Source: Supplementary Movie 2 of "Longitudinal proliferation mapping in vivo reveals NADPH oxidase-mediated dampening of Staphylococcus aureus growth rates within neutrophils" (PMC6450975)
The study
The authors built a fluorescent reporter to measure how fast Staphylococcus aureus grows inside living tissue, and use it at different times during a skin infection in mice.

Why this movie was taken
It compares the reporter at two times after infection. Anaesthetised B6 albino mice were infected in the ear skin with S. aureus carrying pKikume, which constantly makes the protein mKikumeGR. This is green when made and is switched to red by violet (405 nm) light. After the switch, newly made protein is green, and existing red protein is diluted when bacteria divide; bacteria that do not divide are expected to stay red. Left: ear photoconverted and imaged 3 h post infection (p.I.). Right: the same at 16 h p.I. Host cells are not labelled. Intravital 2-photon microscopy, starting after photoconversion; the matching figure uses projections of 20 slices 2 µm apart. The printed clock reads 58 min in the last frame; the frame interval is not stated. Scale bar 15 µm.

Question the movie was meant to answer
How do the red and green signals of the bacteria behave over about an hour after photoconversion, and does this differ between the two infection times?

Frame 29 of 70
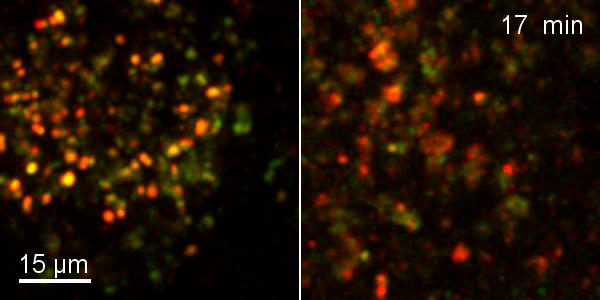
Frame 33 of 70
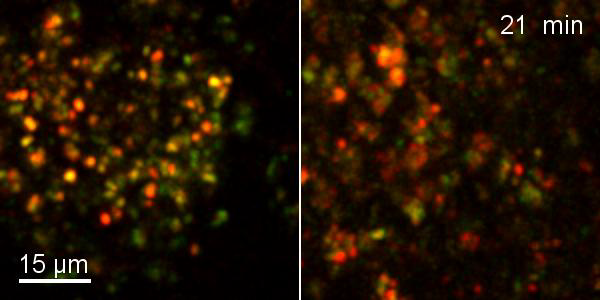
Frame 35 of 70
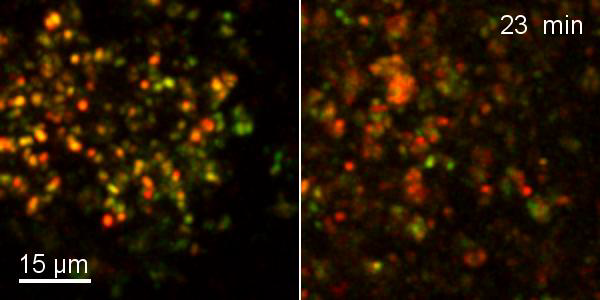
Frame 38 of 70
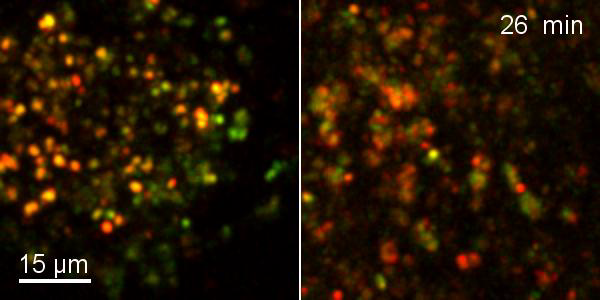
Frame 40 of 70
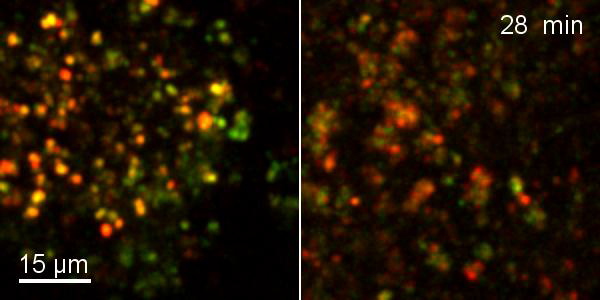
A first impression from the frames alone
Unconverted mKikumeGR recovers as one local front of fine, dense cocci, not evenly across the 3 h population. Seen: from about frame 29 a haze of small, unconverted-rich spots builds on the outer lower flank. It is dense by frames 43-51 and stays there to frame 70, while many inner cocci remain mixed. The notes put the whole-cluster unconverted-to-converted ratio at about 0.49 rising to 0.93, with the flank reaching about 1.5. Known: unconverted protein reports synthesis, and loss of converted protein reports dilution. Inference: the flank may be a fast-growing microcolony or a niche with better nutrients or oxygen, so one growth rate per infection site would hide a spatial pattern. Against this, some unconverted-rich cocci lay at the edge from the start, and tissue movement may have exposed more of them.

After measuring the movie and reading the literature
Uneven color recovery in one staph cluster
In one Staphylococcus cluster in a mouse ear, one side turned from red back to green faster than the other, but following individual spots could not show whether those bacteria grew faster or greener ones moved into view.

The test that matters did not support the claim. If one flank of this cluster holds faster-growing bacteria, individual cocci there should turn green faster than those on the other side. In short tracks, before the field shift at frame 43, 26 of 47 flank tracks and 28 of 75 left tracks rose, with the flank interval spanning zero; after it, 24 of 41 flank and 30 of 48 left tracks rose, with no flank advantage. The same tracking finds greening in all three regions of Movie 1, so the method works where the field is stable. Here the tracks last only 5 to 9 frames and cannot decide.

What is seen in the pixels is a regional difference in one cluster in one ear. A flank window and a left window start with nearly equal green-to-red ratios, 0.52 and 0.50, and end at 1.33 and 0.79. Brightness-matched spots agree, and 200 of 200 shifted windows keep the sign.

It is not one front. All four windows recover, and the flank, 11% of the area, carries 31-39% of the net green gain. The sudden dense look is partly exposure: over frames 40-43 red as well as green rises in the flank, and old red protein cannot be raised by growth. After that step the within-track rate in the flank is about half the window rate, 0.68 against 1.30 log2 per hour, as expected if the bacteria in view are being exchanged. Yet the ratio had climbed steadily before the step while the left was flat, in a window that hardly moved in the plane. I put a material contribution from unequal growth at about 45% (inference) and drift as the main cause at about 40%. Oxygen, nutrients and neutrophil uptake are all untested.

The outer-edge pattern repeats in 0 of 2 other movies. In Movie 1, two of three regions show the opposite geometry, packed masses greenest and marginal cocci red; Movie 3 cannot test it. The 16 h half has no growing gradient.

The paper prints the images and the spread of single objects (Figs 3d, S3) without analysing position. Its 3 h sections, one hour after conversion, are almost uniformly green (Figs 3f, 4c), which speaks against a lasting slow zone. Separate high- and low-growth clusters are already reported with this reporter for Leishmania in ear skin. At most this would be a S. aureus case of that known kind. Tracking in the original stacks would settle it.

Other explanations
1. Entry or exposure by lateral or depth drift: shown to contribute at frame 43 (red and green both jump) and supported by the track/window mismatch. Against it as sole cause: G/R climbs fairly smoothly in frames 12-40 while the flank moved little in the plane. About 40% as the main cause; z-stacks needed.
2. Violet-dose gradient at time 0: flank and left windows start at 0.52 and 0.50, so it does not explain those cells; under-converted cells outside the starting view or at the rim could still enter. About 8% alone.
3. Bleaching, defocus, bleed-through, display scaling: late red falls in both windows and left green falls too; tracks after frame 43 show falling red with nearly flat green (flank G -0.08, R -0.76), which bleaching or defocus could give as well as dilution. About 5% alone.
4. Slower cocci inside neutrophils on the left: the paper reports a median near 20% of bacteria inside neutrophils at 3 h. This is a cause of unequal growth, not an alternative to it; host cells are unlabelled here.
5. Host autofluorescence: much haze resolves into coccus-sized spots. About 2%.

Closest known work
Nearest: PMC6211768 (opened), a photoconvertible mKikume proliferation biosensor in mouse ear showing clusters of high- and low-proliferating Leishmania, 'heterogenic on a tissue level', tied to cellular niches. Different: intracellular parasite, 48 h after conversion, three weeks into infection. What would be new here is only S. aureus at 3 h within one focus, over about an hour, and that is not established.
PMC6450975 (opened): source paper; same data, object spread without position.
PMC5515263 (opened): reaction-diffusion models of growth gradients in bacterial aggregates, including an endocarditis vegetation; not an early skin infection.
PMC12691657 (opened): centre-periphery differences in sae reporter in S. aureus kidney abscesses, varying between abscesses; not growth.
PMC7316508 (opened): Yersinia microcolony periphery responds to nitric oxide; not growth.
PMC12478902 (search listing only): heterogeneous S. aureus replication in osteoblasts.

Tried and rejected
Exclusive front: rejected, 4 of 4 windows end higher. Dose gradient for the flank-left pair: they start level. Window choice: 200/200 jittered placements keep the sign. Dimness alone: matched spots still differ, but in the 90-250 class after frame 43 the left and top-middle windows are nearly flat (0.20/h, intervals span zero) while flank and upper right rise, which the within-track result for the left side does not reproduce. Density predicts recovery: correlation of ratio gain with starting density is -0.26 here and +0.13 to +0.28 in Movie 1; not robust; fold changes in Movie 1 are inflated by near-zero starting green. Whole-field registration: jumps at frame 43 and local windows disagree. Within-track comparison: too few and too short tracks (mean 5-9 frames) to separate sides; the 16 h control gave only 19 tracks, 10 up, interval spanning zero.

